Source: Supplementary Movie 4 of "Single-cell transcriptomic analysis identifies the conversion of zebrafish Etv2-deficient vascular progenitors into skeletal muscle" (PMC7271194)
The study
The authors use single-cell RNA sequencing and live imaging of zebrafish embryos to ask how early vascular and blood progenitors choose their fate, and what the transcription factor Etv2 does in that choice. Vascular progenitors are known to arise in the lateral plate mesoderm (LPM), next to the somites.

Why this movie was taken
It follows an individual labelled cell at higher magnification in the same embryo as Supplementary Movie 3. The embryo is an etv2ci32Gt-/-; UAS:GFP homozygote: Gal4 is inserted into the etv2 coding sequence, which disrupts Etv2 and drives GFP in cells that switch on the etv2 locus. The single grey channel is GFP. The white arrow marks one GFP+ cell that starts in the LPM. Movie 3 is a lateral view, anterior to the left, starting at the 9-10-somite stage; the exact start of this close-up is not stated. One panel; no clock or scale bar is visible in the frames supplied, and frame interval and scale are not stated.

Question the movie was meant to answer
In an embryo lacking Etv2 function, what does a GFP+ cell from the LPM do over time, in position, shape and fate?

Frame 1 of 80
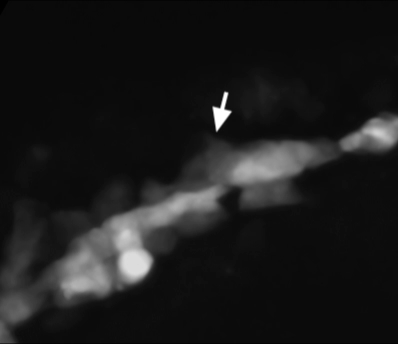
Vascular and blood progenitors in this embryo have switched on the etv2 locus within the lateral plate mesoderm, the strip of mesoderm flanking the somites. Normally, the ETS factor Etv2 then activates endothelial and some blood genes, and angioblasts migrate to the midline to build the first axial vessels. Here the Gal4 insertion disrupts both etv2 copies, so GFP reports that a cell has activated the locus, not that it has functional Etv2 or a vascular identity. Because GFP is stable, it can also mark a cell's history after the locus falls silent. The movie asks whether a progenitor without Etv2 stalls, dies, still migrates as an angioblast, or adopts another mesodermal fate.

For now, the labelled cells still form a mostly continuous cord, many of them stretched along its axis and closely packed, as expected of LPM progenitors. The arrowed cell is dim and lies at the cord's edge, probably its dorsal, somite-facing side; weak GFP could mean recent or low locus activity, or a deeper position. Fainter cells beside the cord may be similar low expressors. One very bright, rounded cell at the opposite edge could be dividing, dying or blood-like; a single frame cannot tell. No fate change can yet be inferred.

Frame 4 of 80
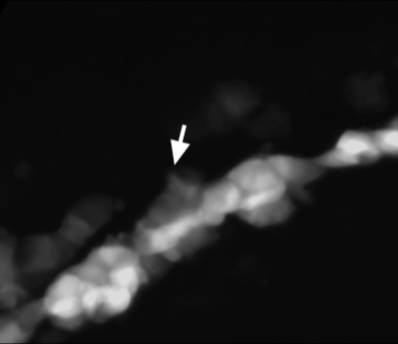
The mutant progenitors are rearranging within the LPM cord and accumulating GFP, but the arrowed cell has not left. It shifts mainly with the strand beside it, so its displacement is mostly tissue movement or drift, not migration of its own. It stays dim against the cord's somite-facing edge, though its outer side now stands out more clearly and ends in a small peak. That could be an early protrusion or a change in packing or depth.

Elsewhere the cord becomes lumpier: anterior to the arrowed cell, the progenitors gather into a compact group of rounded, brighter cells, with only dim cells linking it to the next strand. Changing adhesion or cell division could produce this. Many cells brighten, consistent with Gal4-driven GFP building up without functional Etv2. The very bright round cell changes shape and ends up among several bright neighbours without visible fragmentation, which weakens the death reading but does not prove division.

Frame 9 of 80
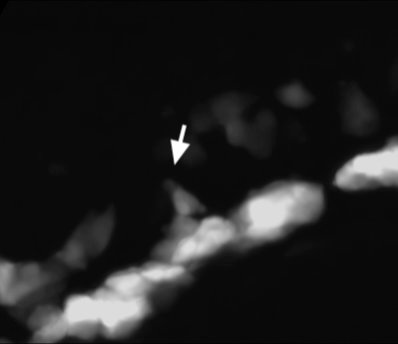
The arrowed progenitor is pulling out of the LPM cord, so losing Etv2 has not abolished its ability to protrude and move. It sends short, changing processes toward the somite side, first two horn-like projections and later a single tapered tip, and its body becomes angular and separates from the bright strand. It now touches the cord only through a dim cell at its base. The cord drifts ventrally while this cell keeps its place, so the gap reflects both tissue movement and the cell's own shape change. The peak noted earlier was therefore probably an early protrusion. Actin-driven protrusion with weakened adhesion to neighbours is a likely mechanism, but this fits a migrating angioblast or a cell diverting to another mesodermal fate.

In the cord, the thin bridge to the posterior strand narrows and then is lost even as neighbours brighten, while the anterior cluster stretches out again, so its rounding was transient. More faint GFP+ cells become visible dorsal to the cord, though their origin was not followed.

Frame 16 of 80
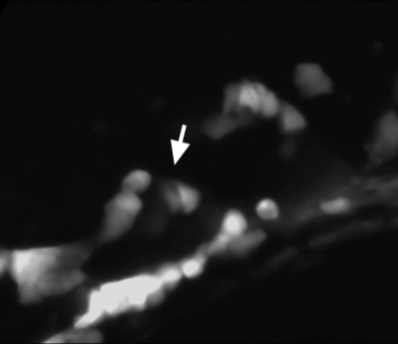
The arrowed progenitor has separated from the LPM cord and rounded up. It loses its basal contact, retracts its tapered process and becomes a smooth oval, then shows a cleft between two unequal lobes, the anterior one dim and streaky and the posterior one brighter. Mitotic rounding with early cytokinesis could look like this, but the cleft lasts only two frames here and no daughter separates, so a fold in one cell or a second cell sliding into view fits as well. It barely advances while the cord sinks away, so this is detachment more than directed migration. A neighbouring elongated cell outside the cord also rounds at its dorsal end and splits into two bodies. Cells nearer the somites brighten, so the Etv2-deficient cells outside the cord persist and accumulate GFP.

The cord itself thins into beads. Its posterior strands briefly rejoin, so the earlier gap was temporary, then fade within a few frames to faint streaks and isolated round cells. That is too fast for stable GFP to decay after the locus shuts off; cells probably moved out of the imaged depth, perhaps medially, or lysed. The round cells could be dividing, dying or blood-like.

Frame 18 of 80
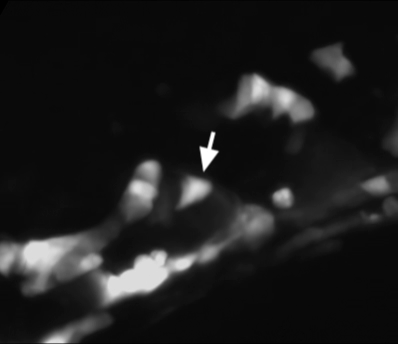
The arrowed progenitor stays alive and motile outside the cord as one cell. Its two lobes give way to a compact, angular body with a bright centre, which then becomes a brighter wedge with a tapered tail toward the cord. No pair of daughters is seen, so the cleft was probably a fold or two overlapping cells, although a daughter could have slipped behind or out of depth. Its small shift matches that of neighbouring cells, so it is reshaping, probably through actin remodelling, rather than clearly migrating. The dorsal GFP+ cells also become more angular, and the most posterior one grows star-like corners, so protrusive activity persists without functional Etv2.

Within the cord, small round bodies bulge from the densest cluster, and the isolated round cell shrinks slightly and turns knobbly. Blebbing, and hence apoptosis, is plausible, because the authors report apoptosis in the wider view of this same embryo, but clustered rounded cells could look alike and no death marker is imaged. No differentiated fate is evident yet.

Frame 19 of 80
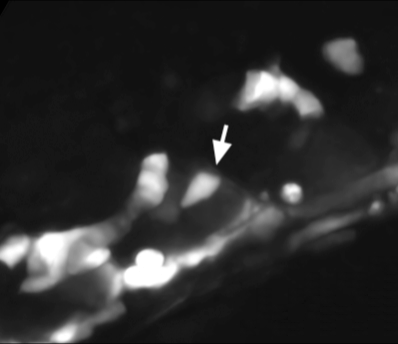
The arrowed progenitor remains a single intact cell outside the cord, remodelling from a wedge into a smoother teardrop, with its broad end toward the somites and its tail toward the cord. This suggests front–rear polarity without functional Etv2, but its small shift again matches that of its neighbours, so directed migration is not shown. The most posterior dorsal cell loses its star-like corners while the dorsal pair sends up a faint spike, so these protrusions are short-lived.

In the cord, the small bodies on the bright cluster give way to one large, smooth, round body. That weakens my blebbing reading; a cell rounding for mitosis, or a cell shifting over its neighbours, fits as well. The isolated round cell also smooths, although a tiny new body nearby could be debris from a dying cell. Posterior strands show more clearly as slender, elongated cells, making wholesale lysis less likely. Because the background and clipped areas brighten too, the overall brightening need not mean more GFP.

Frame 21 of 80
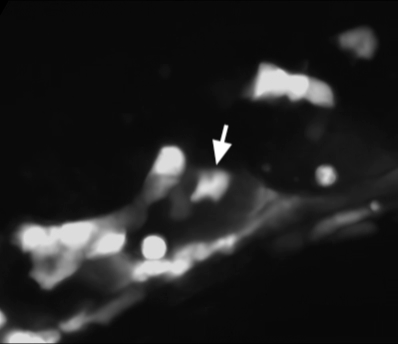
The arrowed progenitor is still a single intact cell probing its surroundings, but the polarity I inferred from its teardrop shape did not last. It first narrows into a rod, then broadens into a block with several blunt corners and a notch on its somite-facing side. Such multipolar remodelling suggests exploratory, actin-driven protrusion without a stable front. The cell moves no more than the dorsal cells around it, so directed migration is still not shown, and no fate is evident.

In the cord, the large round cell lifts off the cluster and becomes a smooth sphere touching it at one point. It is therefore a separate body, probably a cell rounding for mitosis or being extruded; no cleavage or fragmentation is visible. The isolated round cell shifts posteriorly and dorsally farther than its neighbours and looks mottled; it could be motile and blood-like, or dying and passively displaced. Anteriorly, a separate cell joins the bright cluster, showing that contacts still rearrange without Etv2.

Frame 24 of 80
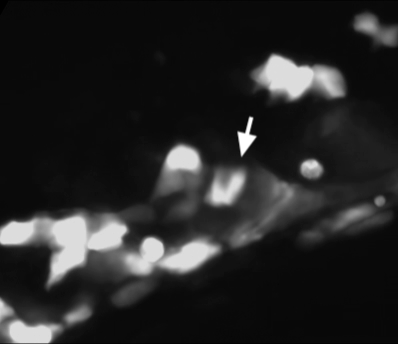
The arrowed progenitor now elongates along the axis from cord to somites and holds a forked shape, so its somite-facing side is more persistent than I suggested. The shallow notch deepens into a cleft and stays for several frames, leaving two dorsal arms joined at a base, while the opposite notch fills in. One cell extending two protrusions fits best, but two closely apposed cells remain possible. Its small posterior shift is shared by its neighbours, so it is still reshaping rather than clearly migrating.

Other dorsal cells also stay active without Etv2: the bright pair extends ragged processes toward the cord, and the most posterior cell becomes dumbbell-shaped, through elongation or possibly division.

In the cord, the sphere settles back among neighbours, weakening extrusion. Nearby, the beaded strand gives way to a thick, spindle-shaped cell. The isolated round cell jumps back and forth against the tissue drift, briefly turning angular, so it is loosely attached; blood-like or dying remains unresolved.

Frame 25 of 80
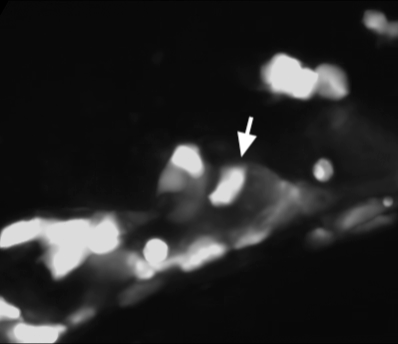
The arrowed progenitor withdraws one side of its fork and becomes a single oblique rod, so the two-armed shape was a passing state. Its anterior arm shrinks to a faint veil along the flank, while the posterior arm and base merge into one solid body whose dorsal end stays in place. Retraction of one competing protrusion, probably by actomyosin, fits best. No second cell emerges, which slightly weakens the two-cell reading, although one could have slipped out of depth. The cell body barely advances, so directed migration is still not shown.

The dorsal pair also pulls in its ragged processes and smooths, so these protrusions turn over quickly without Etv2. In the cord, the thick spindle cell flattens and a thin strand now links it anteriorly, suggesting that contacts are re-forming. The isolated round cell moves posteriorly slightly more than its neighbours, with GFP concentrated on one side; this fits internal compartments or degeneration, but shows no fragmentation.

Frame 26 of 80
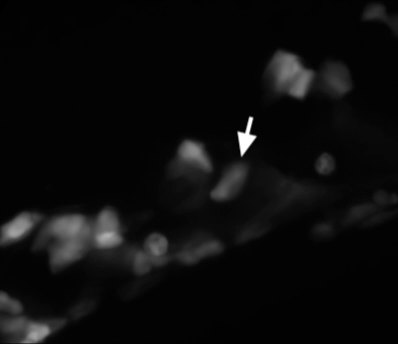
The arrowed progenitor keeps its oblique rod shape, a little longer and slimmer, and probably has not lost GFP. All cells and the background dim together in one step, too abruptly for turnover of stable GFP, so this is an intensity-setting change. Its slight dorsal shift is shared by its neighbours, so it still shows no clear migration of its own. The adjacent dorsal cell draws out a tapered posterior corner toward it, another sign that protrusion continues without Etv2.

With the cells no longer saturated, internal structure appears. The spherical cell on the cord and the isolated round cell both contain dark pockets among brighter patches. A mitotic cell usually spreads cytosolic GFP more evenly, so my mitosis reading of the cord sphere weakens; vacuolated, dying cells are more plausible, though neither fragments here. In the anterior cluster, individual cells become distinguishable, including an upright one with a bright base, so part of its earlier fused look was saturation rather than tight adhesion.

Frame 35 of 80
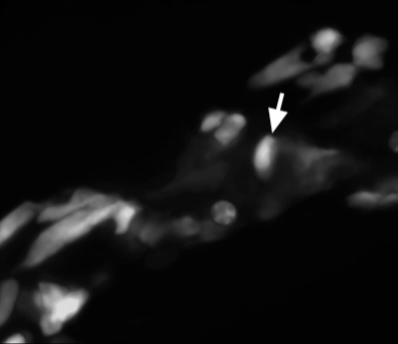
The arrowed progenitor rotates upright and compacts into a smooth half-moon, after first broadening into a block. Its GFP rises clearly relative to its neighbours, which could reflect continued Gal4 output, the same GFP in a thicker cell, or better focus. Its flat posterior face suggests it presses against an unlabelled neighbour. It still shifts only with nearby dorsal cells, so it shows no independent migration and no definite fate.

Other mutant cells change more. The dorsal pair resolves into two spindles extending along the body axis and a cell that rounds up, while the anterior cluster becomes a bundle of slender, parallel cells. Angioblasts and early muscle precursors can both elongate this way, so shape alone cannot assign identity. The cell next to the arrowed one separates into two or three lobes, by division or by overlapping cells coming apart.

Both mottled spheres travel posteriorly about twice as far as the dorsal cells, and the cord sphere slides past its neighbours. They are loosely attached or in another layer; neither fragments, so dying versus blood-like stays open.

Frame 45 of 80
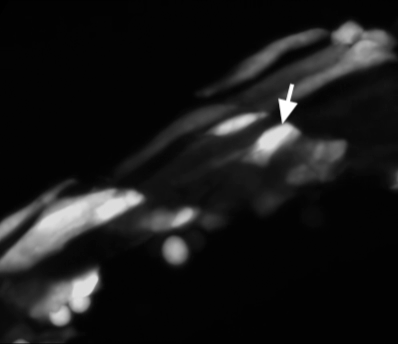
Several Etv2-deficient cells near the somites now behave like differentiating muscle precursors, the strongest fate clue so far. The dorsal spindles stretch progressively into long, smooth, parallel cells along the body axis. The anterior cell of the pair beside the arrowed cell first becomes a short oval, then within one frame a long, dim fibre. Its peak GFP roughly halves while its total changes by only about a quarter, so the same GFP seems to have spread through a longer cell, by stretching or by fusion with an unlabelled myoblast. Angioblasts also elongate, but such straight, parallel cells beside the somites favour muscle.

The arrowed progenitor follows the same path later. Its flat face sends out short posterior processes, so it was probably not pressed against a neighbour; the cell then tilts into line with these fibres. From about frame 43 its front corner tapers, and a faint thin strand extends forward from it. In zebrafish fast muscle, short precursors protrude in random directions before they elongate along the axis [PMC2543113], and this sequence looks similar. The cell body is still short, so its fate is unproven.

Ventrally, smooth round cells emerge at the anterior cluster and another appears beneath the cord, while the mottled sphere moves away and fades from view. Blood-like or dying remains open.

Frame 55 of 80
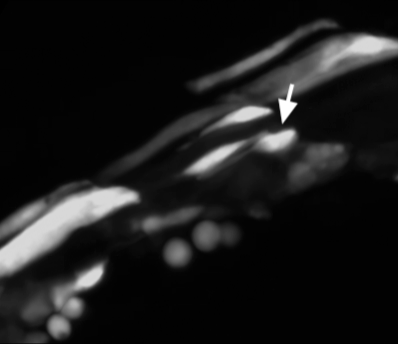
The arrowed progenitor begins to elongate like a muscle precursor, by filling the thin strand that had reached forward from its front corner. The strand thickens into a spindle between frames 49 and 52, while the rear body loses about a fifth of its GFP. The two together rise steadily, with no jump, and by frame 54 they hold about equal shares. A separate bright cell moving into focus should have added signal suddenly, so GFP more likely passed from one part to the other. Zebrafish fast-muscle precursors elongate in this way, extending a protrusion and then filling it, before they fuse [PMC2543113]. Fusion with a dim partner is possible because a narrow dim gap separates strand and body in frames 46–48; late division is possible because two equal bodies end up joined by a thin bridge, although no mitotic rounding precedes them.

The Etv2-deficient neighbours strengthen the muscle reading. The spindle dorsal to the arrowed cell tapers at both ends and lengthens, and the rounded posterior cells flatten into the fibre bundle, so their rounding was temporary. The lobed cells behind the arrowed cell do not elongate, so fates probably differ.

Ventrally, more smooth spheres come into view beneath the cord. Blood-like or dying remains unresolved, although one anterior sphere now shows a dark pocket.

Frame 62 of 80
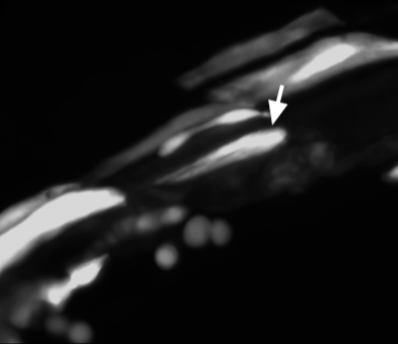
The arrowed Etv2-deficient progenitor now takes on a muscle-fibre-like form, the best evidence yet that this LPM-derived cell is becoming muscle. The thin bridge between its two bright parts thickens over several frames, the dim gap fills, and they become one long profile with a blunt posterior end and a tapered front. The whole outline hardly lengthens meanwhile, so this is mainly filling of a shape already laid out. That weakens late division, since the halves join rather than part, and one cell redistributing its cytoplasm fits best. However, around frames 58–60 the rear part extends as a second strand along the ventral side of the front spindle, so two tightly overlapping cells, or myoblast fusion, remain possible. Muscle identity still rests on shape and position, without a muscle marker.

The spindle just dorsal also extends anteriorly, ending in a bright swelling, while a fine process remains at its posterior tip. The lobed cells behind the arrowed cell instead fade into small patches as neighbours stay bright, so they are degenerating or leaving the imaged depth.

Ventrally, the anterior spheres change position and number between frames, favouring loose, mobile cells, blood-like or dying.

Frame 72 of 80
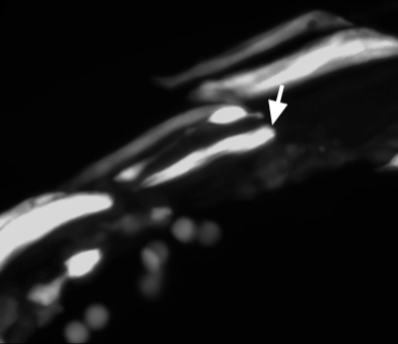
The arrowed progenitor fills its front end. At frame 62 GFP was weak in the anterior tip; a bright patch then forms there, leaves a dim waist behind it for several frames and joins the rest by about frame 71. The bright core lengthens by more than a third while the faint outline grows only about 6%, so cytoplasm seems to move into a protrusion already in place, a second round of the filling seen earlier. Much of the cell is at the display ceiling by then, so its even look cannot tell shared cytoplasm from tightly overlapping cells, and fine streaks persist at the tip. Both ends drift anteriorly with the tissue, and the front draws nearer to the blunt end of the anterior bundle, probably at a somite boundary. Dorsally, the dim fibre lengthens and GFP spreads along the bright one, as in maturing muscle.

The spindle just above it departs from this path: its anterior swelling travels well beyond the tissue drift while the connecting thread thins almost to nothing and the body rounds up. My fibre reading of that cell is weaker; a long protrusion, late division or a cell breaking up fits better.

Ventrally, one sphere resolves into two, and a bright cell appears, draws out a tail and dims within a few frames. This suggests a mobile, perhaps myeloid-like cell, but a dying cell passively deformed remains possible.

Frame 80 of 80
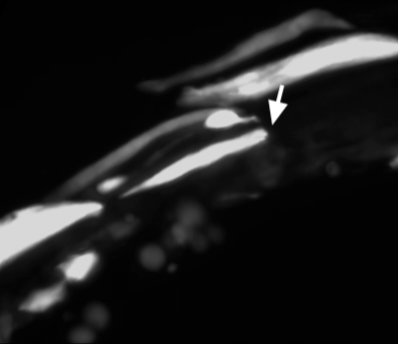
The arrowed progenitor ends the movie as a single, smooth fibre-like profile, completing a visible path from the LPM cord to a muscle-like form without functional Etv2. The streaks at its front tip resolve into one taper, which somewhat weakens the overlapping-cells reading; its saturated middle cannot add to that. It straightens, and its front end advances more than its rear, so it lengthens by roughly a tenth within the general anterior drift and its front comes closer still to the neighbouring bundle. Cytoskeletal alignment probably drives this, and attachment at somite boundaries would normally end it [PMC2543113], though the cell has not clearly stopped. In other work, Etv2-deficient anterior progenitors became heart muscle; here, position beside the somites suggests skeletal muscle, but no muscle marker or striation confirms it.

Just above, the thread behind the anterior swelling fades from view, leaving an isolated oval and a rounded body with a short process. Breakage or late division is possible.

Ventrally, a small cell gives way within a frame to tiny bodies, then a dim remnant, favouring death for that cell. The intact spheres keep rearranging and remain unresolved, so fates appear mixed.

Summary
Vascular and blood progenitors in the LPM switch on the etv2 locus, but here Gal4 disrupts Etv2, so GFP traces where such cells go without it. No clock is given, so times are frame numbers; brightness steps shared with the wider movie of this embryo suggest that both begin at about the 9-10-somite stage. At frame 1 the arrowed progenitor is dim and lies at the edge of a nearly continuous cord. By frames 9–16 it protrudes and detaches as the cord drifts ventrally and thins into beads. Through frames 18–35 it changes from wedge to fork, rod and half-moon, probably by actin remodelling, with little movement of its own beyond the tissue drift. By frame 45 neighbours near the somites are long, parallel cells, and the arrowed cell is tilting into line with them and sending a thin strand forward. In frames 49–62 that strand fills with GFP and merges with the body, in frames 63–72 the front tip fills in turn, and by frame 80 it is one tapered, fibre-like profile. Other cells stay round, change position or apparently break up, so fates are mixed.

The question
The movie answers this partly. It shows position and shape well: a GFP+ cell leaves the LPM cord (frames 9–16), survives near the somites while reshaping (18–35), aligns with the body axis (43–55) and becomes a long fibre-like cell (62–80). Much of the separation comes from the cord moving ventrally, so active migration is not proven. The fate is probably skeletal muscle, from shape, orientation, matching neighbours and a manner of elongation like that of zebrafish fast-muscle precursors [PMC2543113]; the authors also describe it as a myocyte, but no muscle marker or striation confirms it here. Possible overlap with other cells around frames 15–24 and 46–62 leaves some lineage uncertainty, and saturation hides the inside of the late fibre. In the companion heterozygous movie most GFP+ cells gather into a dense axial band and only a few dim, fibre-like cells lie dorsal to it. That supports an effect of losing Etv2, but one that increases an outcome also seen with one functional copy; one embryo of each kind cannot measure it.

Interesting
First, GFP passes from the arrowed cell's body into a thin anterior strand, while their combined signal rises without a jump (frames 48–54), and the front tip fills again later (63–72). Protrusion followed by filling, which the first zebrafish fast fibres use before any fusion [PMC2543113], fits best; myoblast fusion, late division or overlap is less likely. Confidence is moderate. Nuclear and membrane labels, or loss of the fusion protein Myomaker, would test it.

Second, the arrowed cell starts dim at the cord's somite-facing edge, while many brighter cells stay in the cord. Low locus activity or exposure to somite signals might favour diversion. Confidence is low, because depth also affects brightness. Tracking many cells against GFP level and starting position, and manipulating Fgf or Wnt signalling, would test it.

Third, smooth or mottled spheres, some with dark pockets, appear and rearrange from about frame 20, most of them ventrally after frame 41. They could be blood or myeloid cells, or dying progenitors; the authors report apoptosis in this embryo. Confidence is moderate that they are loosely attached, low on identity. Annexin V or cleaved caspase-3 labelling, with gata1 and spi1 reporters, would separate these.

